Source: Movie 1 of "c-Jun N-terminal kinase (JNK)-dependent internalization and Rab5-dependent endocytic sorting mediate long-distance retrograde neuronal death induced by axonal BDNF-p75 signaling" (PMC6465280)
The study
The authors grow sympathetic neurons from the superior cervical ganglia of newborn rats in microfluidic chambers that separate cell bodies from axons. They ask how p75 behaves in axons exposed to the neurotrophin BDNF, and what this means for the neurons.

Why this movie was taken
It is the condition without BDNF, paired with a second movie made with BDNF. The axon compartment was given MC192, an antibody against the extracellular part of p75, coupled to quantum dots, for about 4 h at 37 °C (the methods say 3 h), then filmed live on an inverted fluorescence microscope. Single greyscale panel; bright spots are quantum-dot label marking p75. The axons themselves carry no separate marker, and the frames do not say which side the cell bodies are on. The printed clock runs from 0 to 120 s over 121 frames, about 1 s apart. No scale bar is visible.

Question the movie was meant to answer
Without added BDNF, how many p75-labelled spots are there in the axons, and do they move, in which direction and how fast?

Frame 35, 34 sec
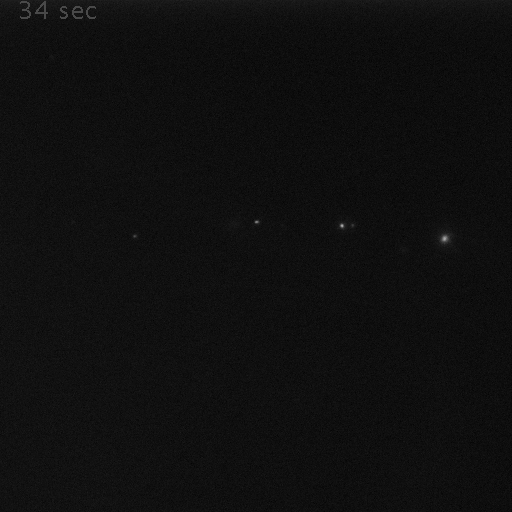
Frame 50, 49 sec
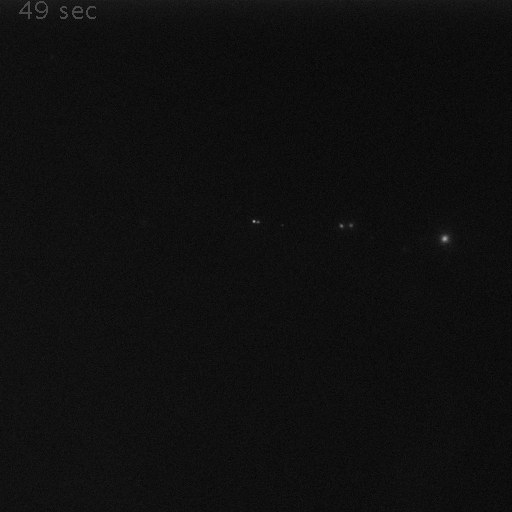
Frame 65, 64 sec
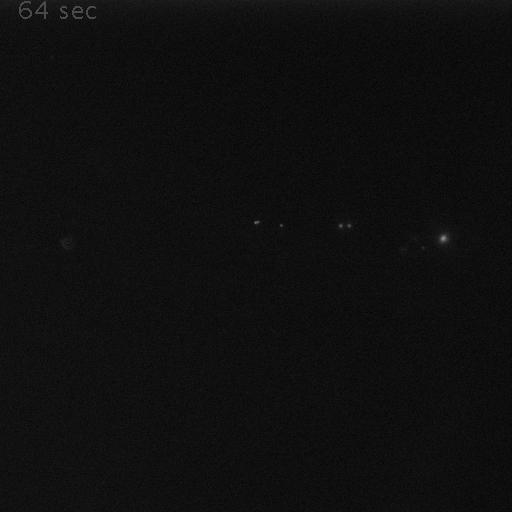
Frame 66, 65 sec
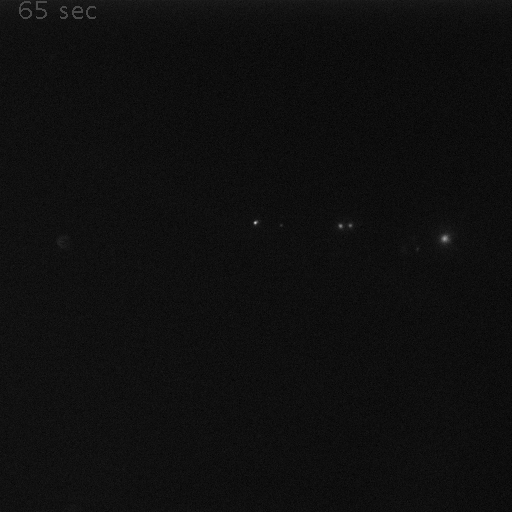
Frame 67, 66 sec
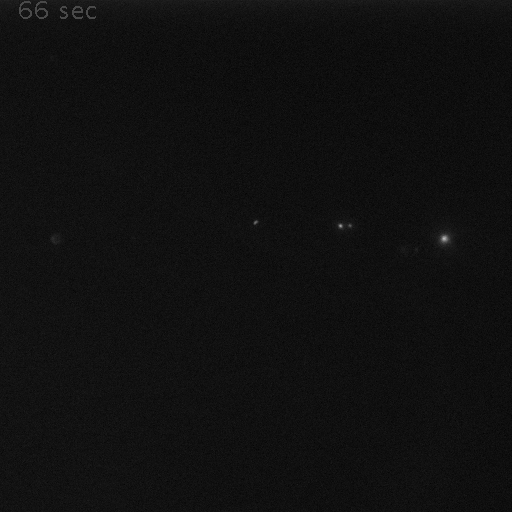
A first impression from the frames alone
A long-parked p75-labelled structure departs abruptly without added BDNF and runs one way out of the field. Seen: a diffuse spot sits beside the two-dot structure from the first frame, with at most a slight creep, until about 37 s. It then travels in one direction, nearly stops at 62-64 s, resumes at 65-66 s and leaves around 74 s. The parked site is not visibly occupied in the sheets soon after departure, which supports true departure over blinking. Established: start, pause and restart with a fixed heading is typical of microtubule motor cargo. Inference: a p75 endosome changes from a held to a moving state without added BDNF, by basal transport, endogenous ligand or antibody crosslinking. What triggers the release after tens of seconds is unexplained.

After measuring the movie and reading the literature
A parked receptor cargo leaves without added BDNF
In nerve fibres given no extra BDNF, one labelled p75 receptor cargo sat still for about 38 seconds and then ran out of view, an ordinary stop-and-go movement that also happened once in the paper's BDNF movie.

What could not be tested comes first. This movie has no motor inhibitor, no ligand block, no monovalent label and no axon marker. Cause, motor and direction relative to the cell body are inferred.

The event itself is real, and it is one event. A blurred p75-labelled spot stays near x 236, y 224 for 37 s, then leaves: x falls from 234.4 to 209.1 between 37 and 40 s. Four stationary spots do not jump. The site drops from 3.85 to about 0.4 grey levels above background and stays there to the end. A second cargo passing while the first blinked off is unlikely: nothing is seen arriving, with scores of 2.7 or less where the same test gives 9-14 for the known cargo. A single higher score at 32 s is edge flicker of a bright static spot.

The cargo runs left at about 7-8 px/s, slows in the middle and exits at 74 s. The near-stop at 62-64 s coincides with a defocus ring at a bend; the spot is sharp just before and again by 70 s. Part of that pause may be movement along the optical axis, so "pause and restart" holds only in projection.

Ordinary motor-driven axonal transport is the best reading. A later cargo comes in and parks on the same line, no movers appear outside the axon band, and nine spots stay put. Against a simple one-way picture, one faint spot moves left and back right at 60-76 s; this also argues against flow. Retrograde is inferred from the paper's leftward kymographs and from Movie 2, where 14 of 15 linked moving tracks go left.

It is not special to missing BDNF. Three hold-then-run events were found: this one, a less abrupt one in the same movie, and one in Movie 2 with BDNF, held about 40 s. Three events give no release rates to compare.

The source paper already counts about 10 of roughly 30 vesicles without BDNF as mobile (Fig. 1c), though its example kymograph shows only static lines and its text calls transport continuous. The nearest paper, PMC9008462, reports BDNF-quantum-dots that appeared stationary and later resumed transport. Only the setting is left as new: MC192-labelled p75 in sympathetic axons without added BDNF. Nothing visible triggers release, and a random switch is enough.

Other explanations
1. Flow or a loose quantum-dot clump: about 4%. For: defocused, changes depth, leaves the field. Against: held 38 s; bent path; 9 spots static >30 s; a nearby spot moves right at 71-75 s while this one runs left; no movers outside the axon band. The flow arrow in Fig. 1a points opposite to the run only if the movie has the figure's orientation (inference).
2. Another cargo passing just as the parked one blinked off: about 2%. For: quantum dots blink and bright spots hide x 250-263. Against: the incoming test is negative and its positive control works; the site stays dark for 82 s.
3. Stage or focus jump: under 2%.
4. Internalisation just before departure: cannot be tested here, not needed.
5. Release caused by residual ligand or antibody crosslinking: cannot be tested here, neither needed nor excluded.

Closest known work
Nearest: PMC9008462 (opened at passages): BDNF-quantum-dots in DRG axons; some 'appeared to be stationary ... but then resumed active transport at a later point in time'. Same behaviour; differs in label (ligand, so BDNF present), neuron type and receptor. Left as new: only the setting, i.e. MC192-labelled p75, sympathetic axons, no added BDNF.
PMC4148448 (opened): stop-and-go NGF and antibody-labelled p75NTR in DRG axons, pauses quantified; differs in cell type and virus context.
PMC4735336 (opened): NGF and proNGF vesicles with stop-and-go motion and variable pauses; ligand label.
PMC6579510 (opened): axonal mitochondria mostly resume in the original direction; different cargo.
PMC4674899 (opened): nanoparticle endosomes held under laser light sometimes resume; quantum-dot endosomes rarely affected. A lead only.
PMC6465280: source paper (opened).

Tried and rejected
Stage jump: rejected. Return of the parked spot: none; a small residual of 0.43 grey levels stays at the site, against -0.03 at the sham site, perhaps the faint band running through it. Passing cargo plus blink: the first test was weak because of a background step at 34 s; repeated with correction and a positive control it is negative. Clean motor pause at 62-64 s: not accepted, because it coincides with the strongest defocus. Label gain during the run: not claimed, brightness changes severalfold with focus and aperture. One-way motion for every spot: rejected, one spot moves back and forth. Matching Fig. 1b's static lines to this movie by eye from spacing: no clear match, no conclusion. Search for ligand-free p75 antibody transport: no direct hit.

